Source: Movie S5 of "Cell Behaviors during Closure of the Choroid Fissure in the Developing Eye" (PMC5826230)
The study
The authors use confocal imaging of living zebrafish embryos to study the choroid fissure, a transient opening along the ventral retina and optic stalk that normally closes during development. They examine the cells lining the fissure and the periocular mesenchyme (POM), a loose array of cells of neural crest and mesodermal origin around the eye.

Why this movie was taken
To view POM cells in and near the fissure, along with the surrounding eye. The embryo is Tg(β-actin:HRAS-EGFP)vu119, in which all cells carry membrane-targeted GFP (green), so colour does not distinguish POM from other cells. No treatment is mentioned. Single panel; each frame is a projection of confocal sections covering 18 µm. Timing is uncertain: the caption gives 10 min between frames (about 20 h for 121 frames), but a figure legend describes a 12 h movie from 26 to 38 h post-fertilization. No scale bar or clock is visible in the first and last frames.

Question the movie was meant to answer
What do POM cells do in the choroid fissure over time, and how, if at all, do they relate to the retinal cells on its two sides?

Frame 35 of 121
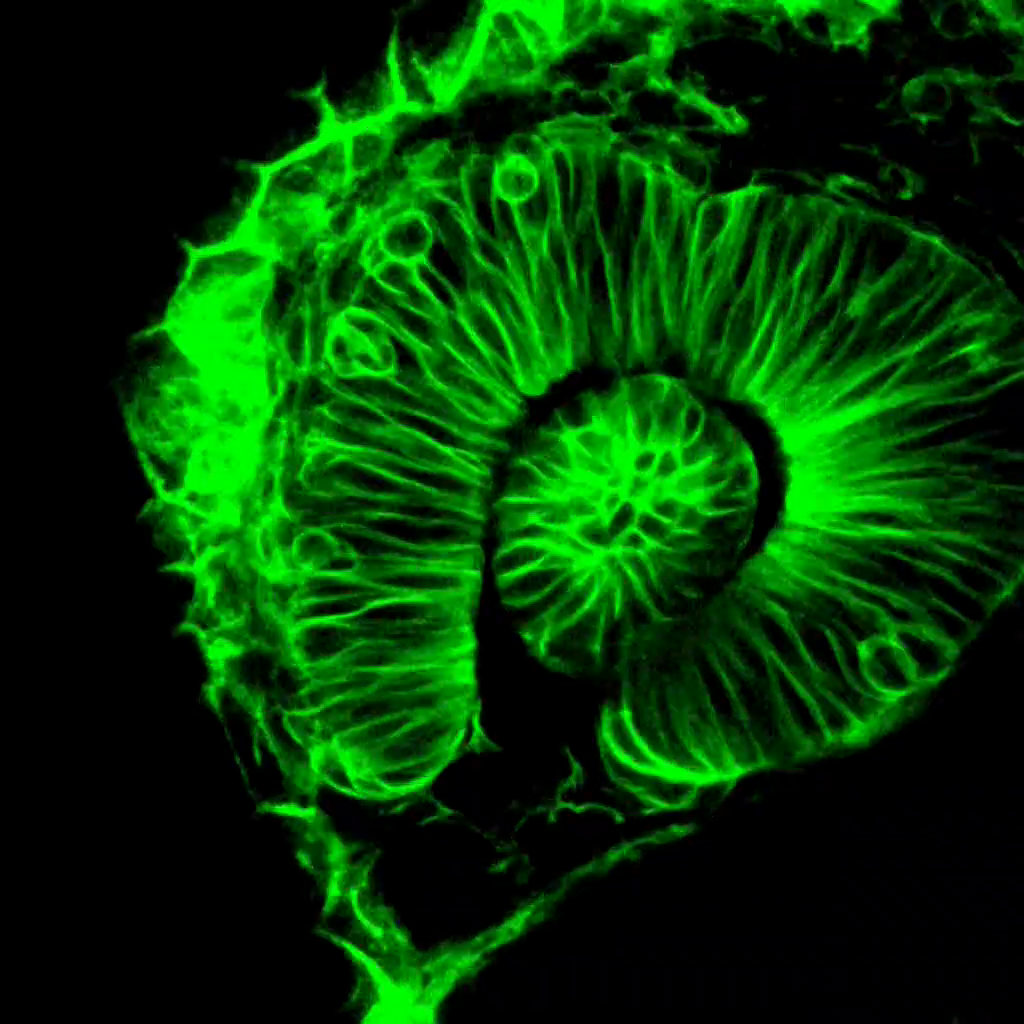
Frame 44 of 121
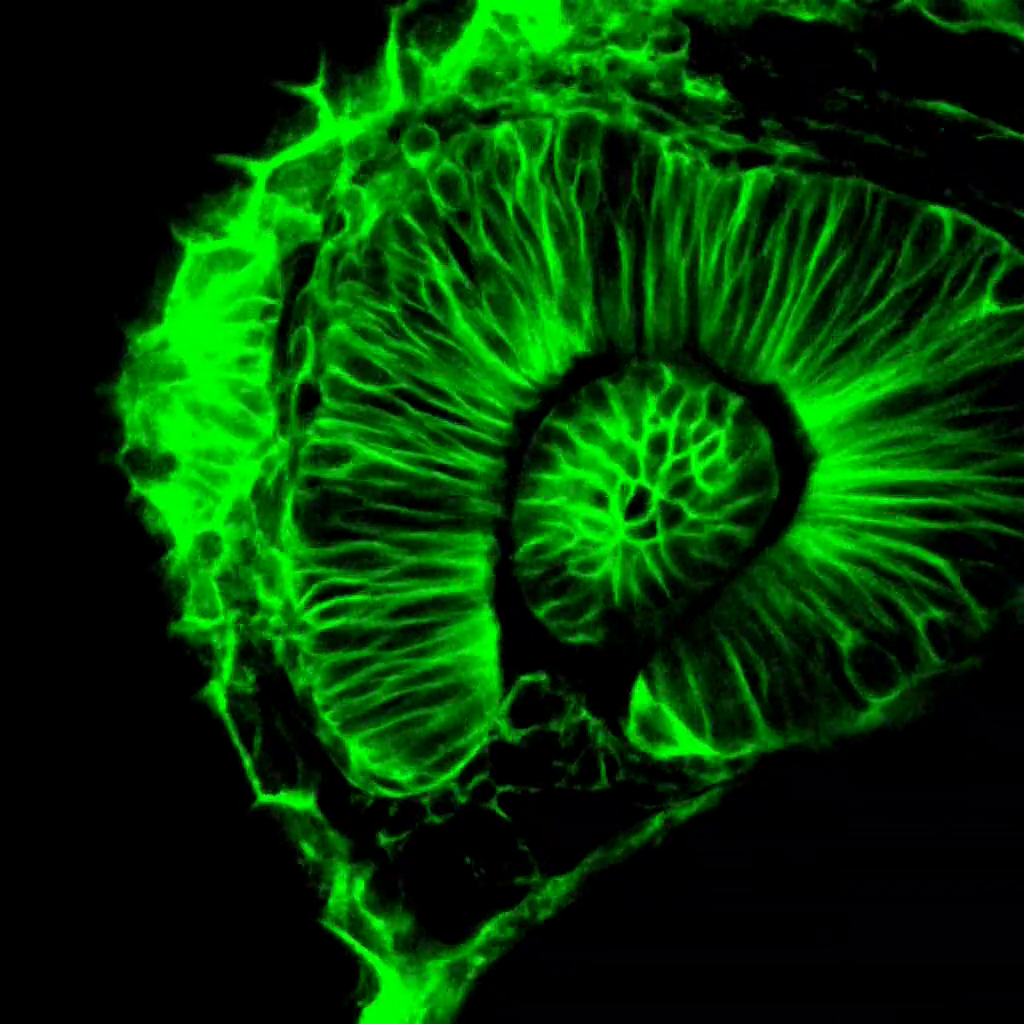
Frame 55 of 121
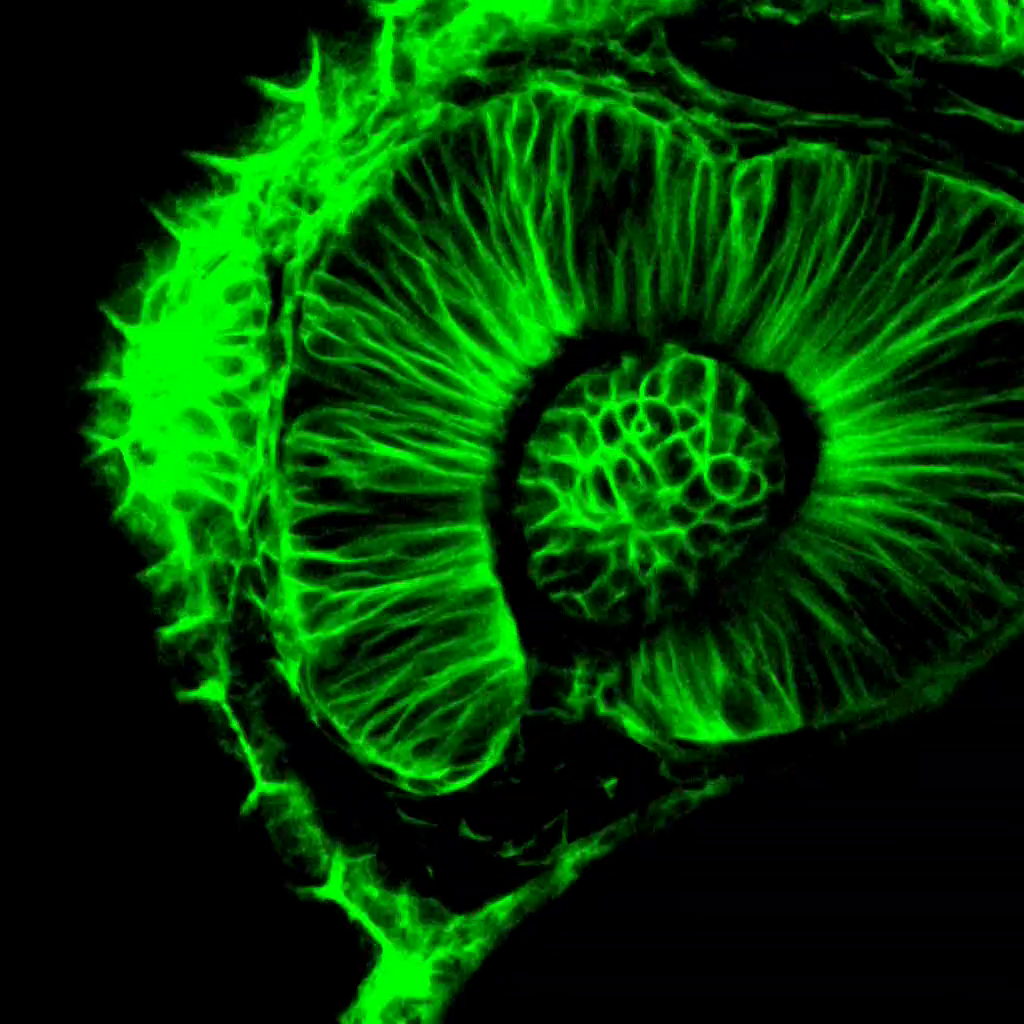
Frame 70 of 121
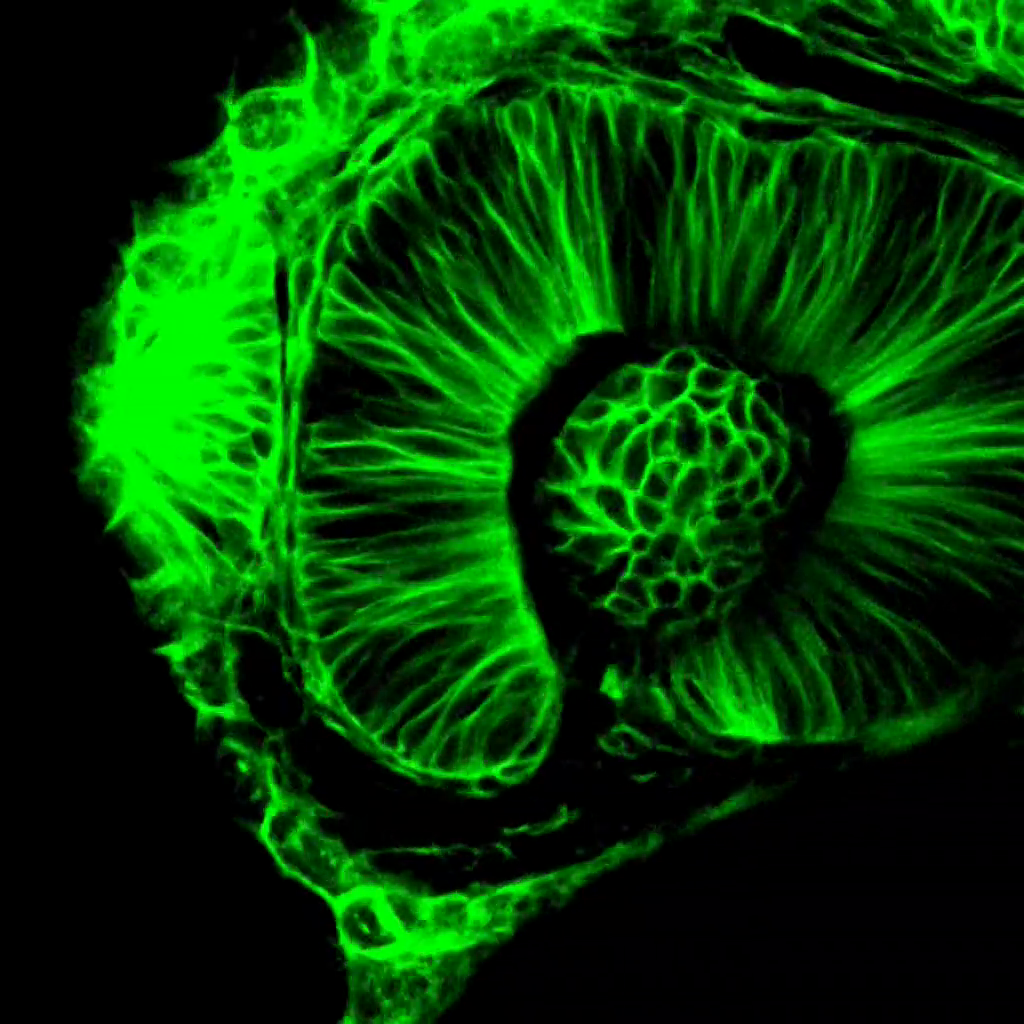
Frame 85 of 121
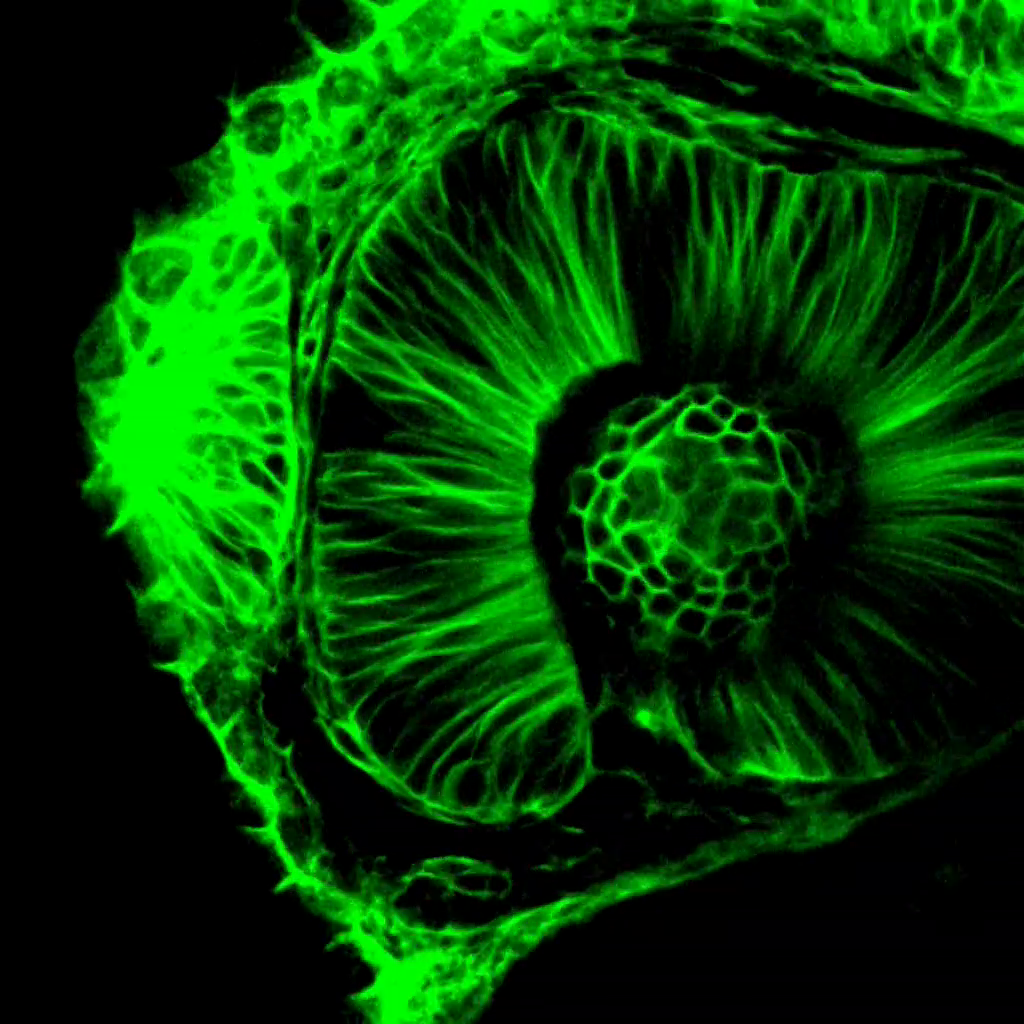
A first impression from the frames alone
Mesenchymal processes repeatedly dock at the same corner of the columnar lip. Seen: a small profile or process sits at or near this corner around frames 35-49, 73-79, 83-103 and 110-121, although the rest of the fissure mesenchyme is rearranged or lost in between. Inference: the corner may be a preferred adhesion site, a local basement-membrane feature, or a place where lip cells themselves protrude. It would mean that association with the margin is spatially patterned rather than random.

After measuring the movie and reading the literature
Corner contact is probably vessel, then bridge
In one developing zebrafish eye, what looked like cell processes repeatedly docking at one corner of the closing fissure is better read as a vessel-like ring beside the tissue edge, followed much later by one long-lasting contact that partly bridges the two edges, both resembling structures already described there.

The fissure in the ventral eye is the doorway through which the hyaloid vessels enter, and its lips later fuse. The first reader saw small processes return to one corner of the columnar lip and proposed a preferred docking site.

What cannot be tested comes first. All membranes are green, the data are a projection, and there is one embryo; the owner of each process and any adhesion site are untested. A closed-lumen test of the later structure came out against a tube (0 of 12 frames). The claimed return in frames 110-121 is unmeasurable because intensity, registration and segmentation break down after frame 104.

The structures are real, but 'repeated docking at the same corner' is not established. In frames 35-49 a spiky profile on the lens-side face of the lip opens into a C and then a ring pressed against the lip; at 47-48 the ring encloses a lumen without gap filling. Contact then is broad: the strongest point scatters (SD 16 deg), with 2-5 segments per frame. In frames 50-71 inner contact passes threshold in 6 of 20 usable frames, more at a lower threshold. In frames 72-104 it passes in 27 of 29, steady near -20 deg from frame 83 (SD 2-3), as one persistent contact would give. The arch to the opposite side is interrupted around frames 80-86 and continuous around 90-98. A second, more ventral contact accompanies it in 90% of frames 83-94 but only 10% of 95-104.

The likeliest reading, about 65%, is a forming hyaloid vessel first, then a contact that becomes either the border of the vessel bed or an early bridge between the margins. Movie S6 shows the blood-carrying hyaloid vessel along the lip, and Movie S3 a protruding margin cell; neither tests docking.

The source paper states that POM processes contact both lips, and Figure 1J colours a ring at the columnar lip and later profiles as POM; no passage read maps contact positions. The nearest paper, Eckert et al. (PMC7215994), describes margins touching the hyaloid vein, a possible scaffold for pioneer cells bridging the gap. A review places first zebrafish contact in the upper third, above the vessel. These can account for a lasting contact near the inner mouth without a special adhesion spot.

A true adhesive corner is not excluded, but two measurable episodes in one movie cannot support it. An endothelial reporter with mosaic lip labelling, imaged in full 3D, would decide.

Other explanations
1. Preferred adhesion site or local basement-membrane feature (about 8%). For: inner contact in 27 of 29 usable frames 72-104 with SD 2-3 deg from frame 83. Against: a single persistent contact gives that anyway; earlier contacts scatter (SD 16) and other sectors are occupied. Only two measurable episodes, one embryo. Needed and not runnable here: 3D contact map on both lips, laminin/nidogen/integrin staining.
2. Motile POM contacts in a narrowing gap, no fixed site (about 17%). For: contacts spread over the fissure face in frames 35-62; bridge interrupted around 80-86, so a contact could have been lost and remade. Against: closed ring and long persistence afterwards. A POM label would decide.
3. Plane or posture change, or projection overlap, making unrelated profiles look like returns (about 10% as the main cause; likely contributor for 105-121). For: checks. Against: frame-to-frame continuity of contact in 83-104.
The lip-cell-protrusion idea is one version of part (ii) of the best reading, not counted separately: the arch is continuous with both sides in frames 90-98 and S3 shows a protruding margin cell, but all membranes are green so ownership is unresolved.

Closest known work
PMC7215994 (Eckert 2020, opened) is nearest. Same: margins interact closely with the hyaloid vein, which may be a scaffold on which pioneer cells bridge the gap; vein about 12.7 x 11.7 um at first contact. Differs: marker-labelled vessels; no corner map of POM contacts in the passages read. Left as new: only an unlabelled, single-movie record of where contacts sit on one lip.
PMC7829581 (review 2021, opened): first zebrafish contact is in the upper third because the hyaloid vessel lies in the analogous lower region; discusses margin-cell protrusions.
PMC7311462 (2020, opened): kdrl-positive cells passing through the fissure at 24-30 hpf; cites James 2016 for rim-cell/vessel interaction. James 2016 was not found in the searches and not read.
PMC5405983 (2017, opened): optic artery and vein enter through the fissure at 1 dpf; no lip contact map.
PMC5826230 (source, opened): POM processes contact both lips.

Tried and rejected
A second lip segmentation using outward-normal angle was dropped: heavy opening rounded the lip so that lip tissue counted as contact, and 17 of 75 frames were flagged bad. For the record it did not show a fixed angle either: high occupancy lay near -15 to -5 deg in 72-82 and 15-50 deg in 83-105, a shift I attribute to the rounding. The first segmentation failed in scattered frames and from 105 onward; those were excluded. Closed-lumen test: enclosed at 47-48, enclosed with closing at 45, 46 and 49; 0 of 12 for the pocket in frames 74-100; a small ring (206 px) at frame 105; seeds at 43, 102 and 104 fell on wall. Not done: opposite-lip contact map, and a formal chance null (only two measurable episodes).

